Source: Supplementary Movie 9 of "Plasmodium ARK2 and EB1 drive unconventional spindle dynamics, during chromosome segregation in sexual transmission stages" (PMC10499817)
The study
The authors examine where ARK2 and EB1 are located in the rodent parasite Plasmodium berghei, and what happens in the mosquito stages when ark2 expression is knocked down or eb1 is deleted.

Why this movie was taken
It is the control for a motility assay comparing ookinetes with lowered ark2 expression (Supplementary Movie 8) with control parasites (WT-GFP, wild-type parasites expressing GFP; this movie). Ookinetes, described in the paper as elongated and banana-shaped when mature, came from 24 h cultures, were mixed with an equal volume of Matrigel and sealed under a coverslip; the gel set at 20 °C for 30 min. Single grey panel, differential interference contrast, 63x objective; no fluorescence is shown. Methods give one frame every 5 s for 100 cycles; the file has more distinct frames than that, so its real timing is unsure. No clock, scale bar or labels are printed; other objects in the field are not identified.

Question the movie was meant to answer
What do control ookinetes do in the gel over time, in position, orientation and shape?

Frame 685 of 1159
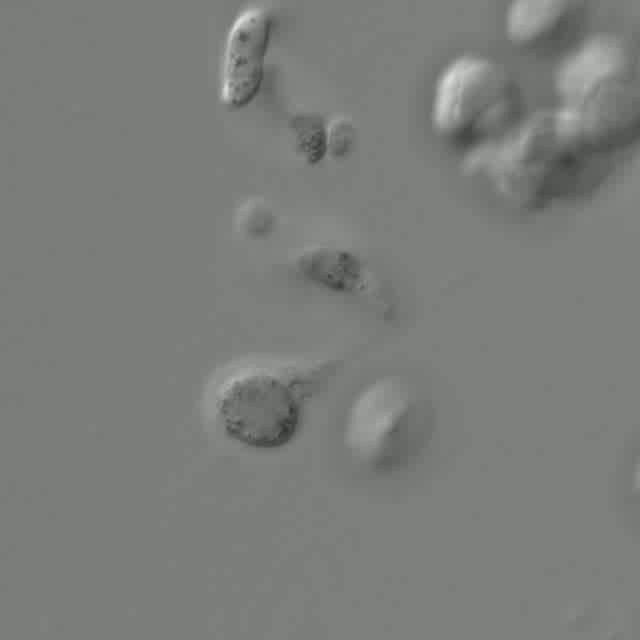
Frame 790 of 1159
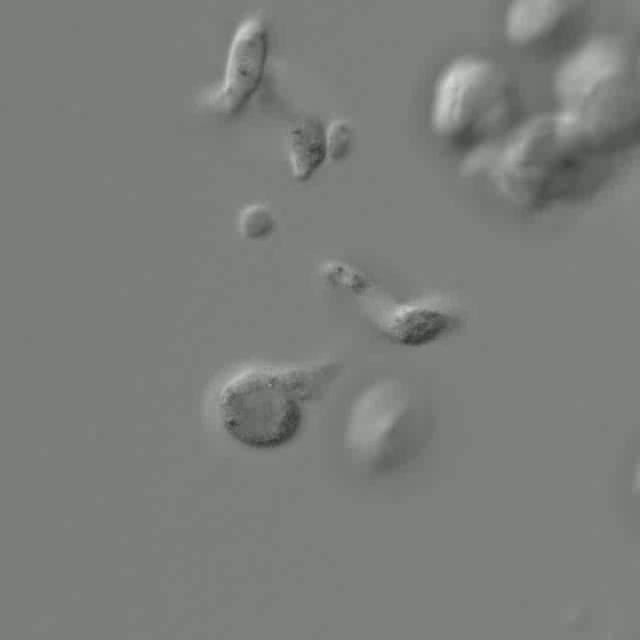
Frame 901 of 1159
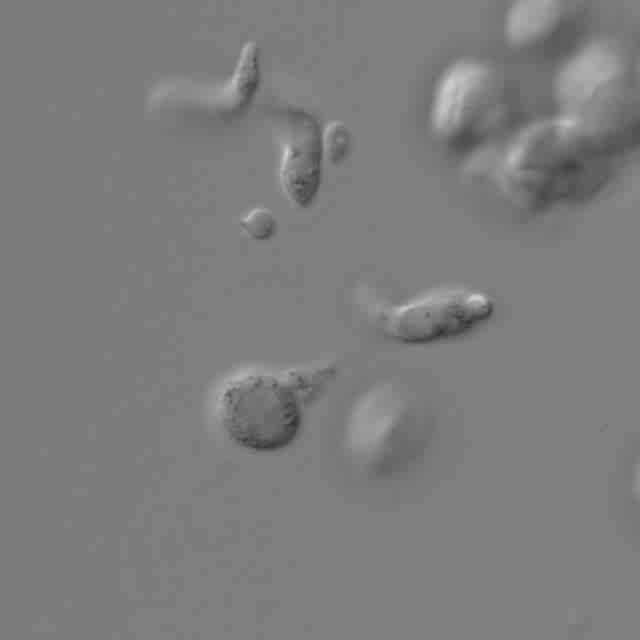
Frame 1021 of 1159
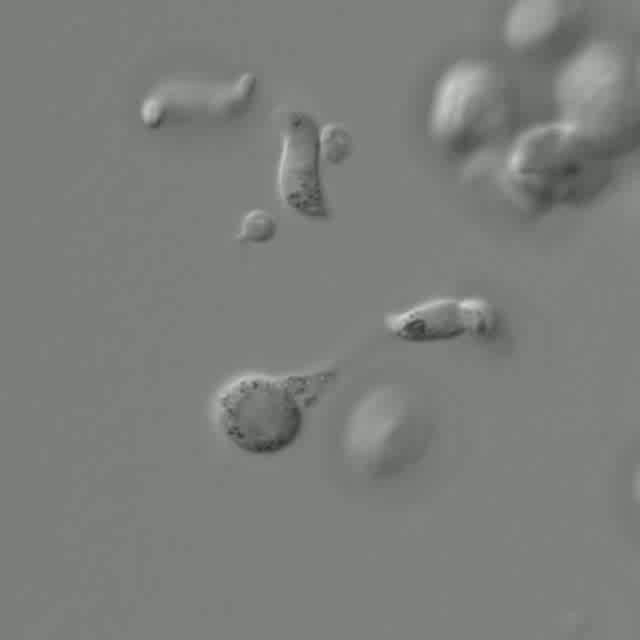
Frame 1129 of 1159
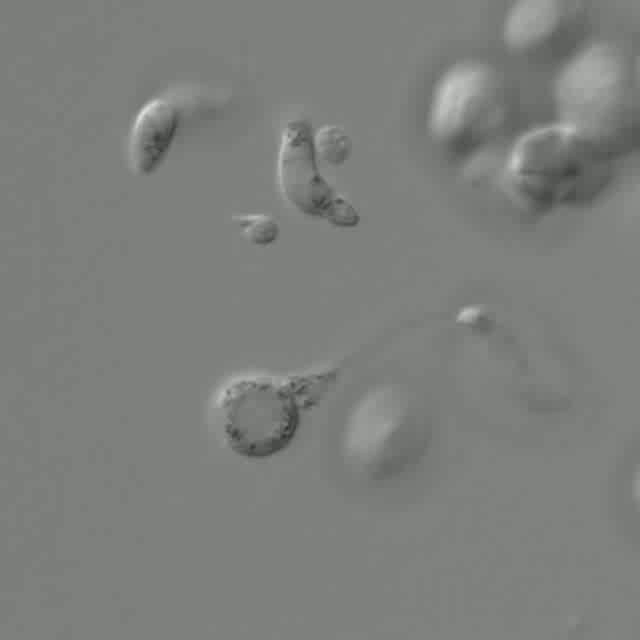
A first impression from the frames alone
Ookinetes squeeze through stationary necks, often where they change heading. Seen: in each cell a slender or knob-like clear tip emerges first. Dark granules crowd behind a waist that hardly moves in the gel, then pass through and fill the front. The clearest necks lie at or next to a change of course: the first cell dips at about 661-727, then turns down beyond its second neck at 1021-1123, and the second cell's waist sits where it angles off from 1110. Known: fixed rings that grip the matrix are described in gliding Toxoplasma, and stationary constrictions are reported for ookinetes in the midgut (PMC9839348). Inference: the neck may be a local grip site around which the cell also re-aims, so constriction and steering could be linked. Not every turn has a visible neck (the first cell's turn at 760-826 does not), and a tight gel pore could cause both squeezing and deflection.

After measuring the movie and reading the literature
Crawling malaria ookinetes form waists in gel
In one movie, two of three malaria ookinetes crawling through gel narrowed at a waist that their contents then passed through, much as reported for a related parasite, but a link between waists and turns was not found in the one cell that could be tested.

The steering idea did not pass its test, and the waists are fewer than claimed. In the first cell, turning at the three necks was no greater than at random points of the same path (p = 0.29 and 0.36). It reached 40 degrees at one neck of three, and turns of 92-93 and 52-53 degrees had no visible neck. With three necks seen in projection, a link is not excluded, only unsupported.

What is seen is narrowing: four events in two of three ookinetes. The clearest is the second cell near the end. A clear knob pushes out, a waist lies behind it, and granules gather behind the waist and then fill the front lobe, with both lobes in focus. The first cell shows three events. One, at frames 145-345, was missed by the first reader, but it has a notch only on the inner side of a bend. The other two are partly out of focus. The third cell has a pointed tip but no two-sided waist.

Is the waist fixed in the gel? After correcting a drift of about 23 px, it stayed within about 8-12 px in two of the three events that could be traced: 63-71 px for the first cell's last notch, and 9 by 12 px for its first notch while the front advanced 57 px. For the second cell, one method shows a backward creep of 21 px against a front advance of 17, and another shows no steady shift. Tracing is rough throughout.

This resembles the constriction of Toxoplasma in gel, which is fixed in the matrix and pulls it inward. The paper reporting it also cites stationary constrictions in ookinetes in the mosquito midgut. There, loss of the ring costs directionality, so its known role is nearer to holding a course than changing it. Whether the ookinete grips the gel here is untested: no beads, label or gel series are available, and a tight pore could also narrow the cell. Helical travel with a pitch of 12.6 um would make turns frequent and bring necks and turns together by chance; that is inference.

Movie 8, one ookinete with lowered ark2, shows a similar narrow tip and turn by eye. The source paper reports similar motility and plots percent motile in Supplementary Fig. 7, and Fig. 4 adds no motility data. What remains is modest: a known kind of constriction, seen in a few ookinetes in plain gel.

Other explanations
1. A tight gel pore squeezes and perhaps deflects the cell: about 30%. For: Matrigel is a mesh; another group explained Toxoplasma constrictions this way. Against: the waist forms at the tip and recurs in one cell; Toxoplasma force maps argue against pores. Not excluded here.
2. Tilt, defocus or a bend crease makes a false waist: about 10% as the whole account, but likely to contribute to all three events in cell 1. Against: cell 2.
3. Squeezing past neighbouring cells: explains parts of Movie 8 and may affect cells 2 and 3, which pass near other objects. Not seen at cell 1's middle and last waists.
4. For any neck-turn pairing: frequent turning alone. Ookinete helices in gel have a period of 1.6 min and pitch of 12.6 um, so turns would recur about as often as necks if those come once per body length as in Toxoplasma. Agrees with; preferred for the pairing, about 75%.

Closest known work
Nearest, opened: PMC9839348. Toxoplasma in Matrigel and fibrin: constriction fixed in the matrix, at least one in each of 99 wild-type parasites per body length, inward matrix pull; parasites without it lose directionality. It cites Freyvogel 1966, Zieler and Dvorak 2000 and Vlachou 2004 for stationary annular constrictions in ookinetes in the midgut. Same: contents pass through a waist. Differs: here ookinetes in Matrigel, no force data. Left as new: only the plain-gel setting for ookinetes, as far as my searches reached.
PMC7471008, opened at passages: recalls earlier work that ookinetes are flexible and constrict temporarily in the microvillus network. Differs: midgut tissue.
PMC4286792, opened at passages: helical ookinete motion in 3D; none of the passages returned concerned constriction.
PMC8033522, opened at passages: ookinetes on elastic gels; no ookinete constriction in the passages returned.
Not opened: Freyvogel; Zieler and Dvorak; Vlachou; Munera Lopez 2022.

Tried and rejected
Chained drift correction underestimated the drift; replaced by direct registration. Whole-cell masks merged with the DIC halo. Width profiles worked for cell 1's last waist, roughly for cell 2, and failed for cell 1's middle waist. Outline notches worked in part for cell 1's first waist and cell 2, and failed for cell 1's last waist. Speeds and durations in seconds were dropped because timing is unsure. Neck-turn association was tested and not supported.

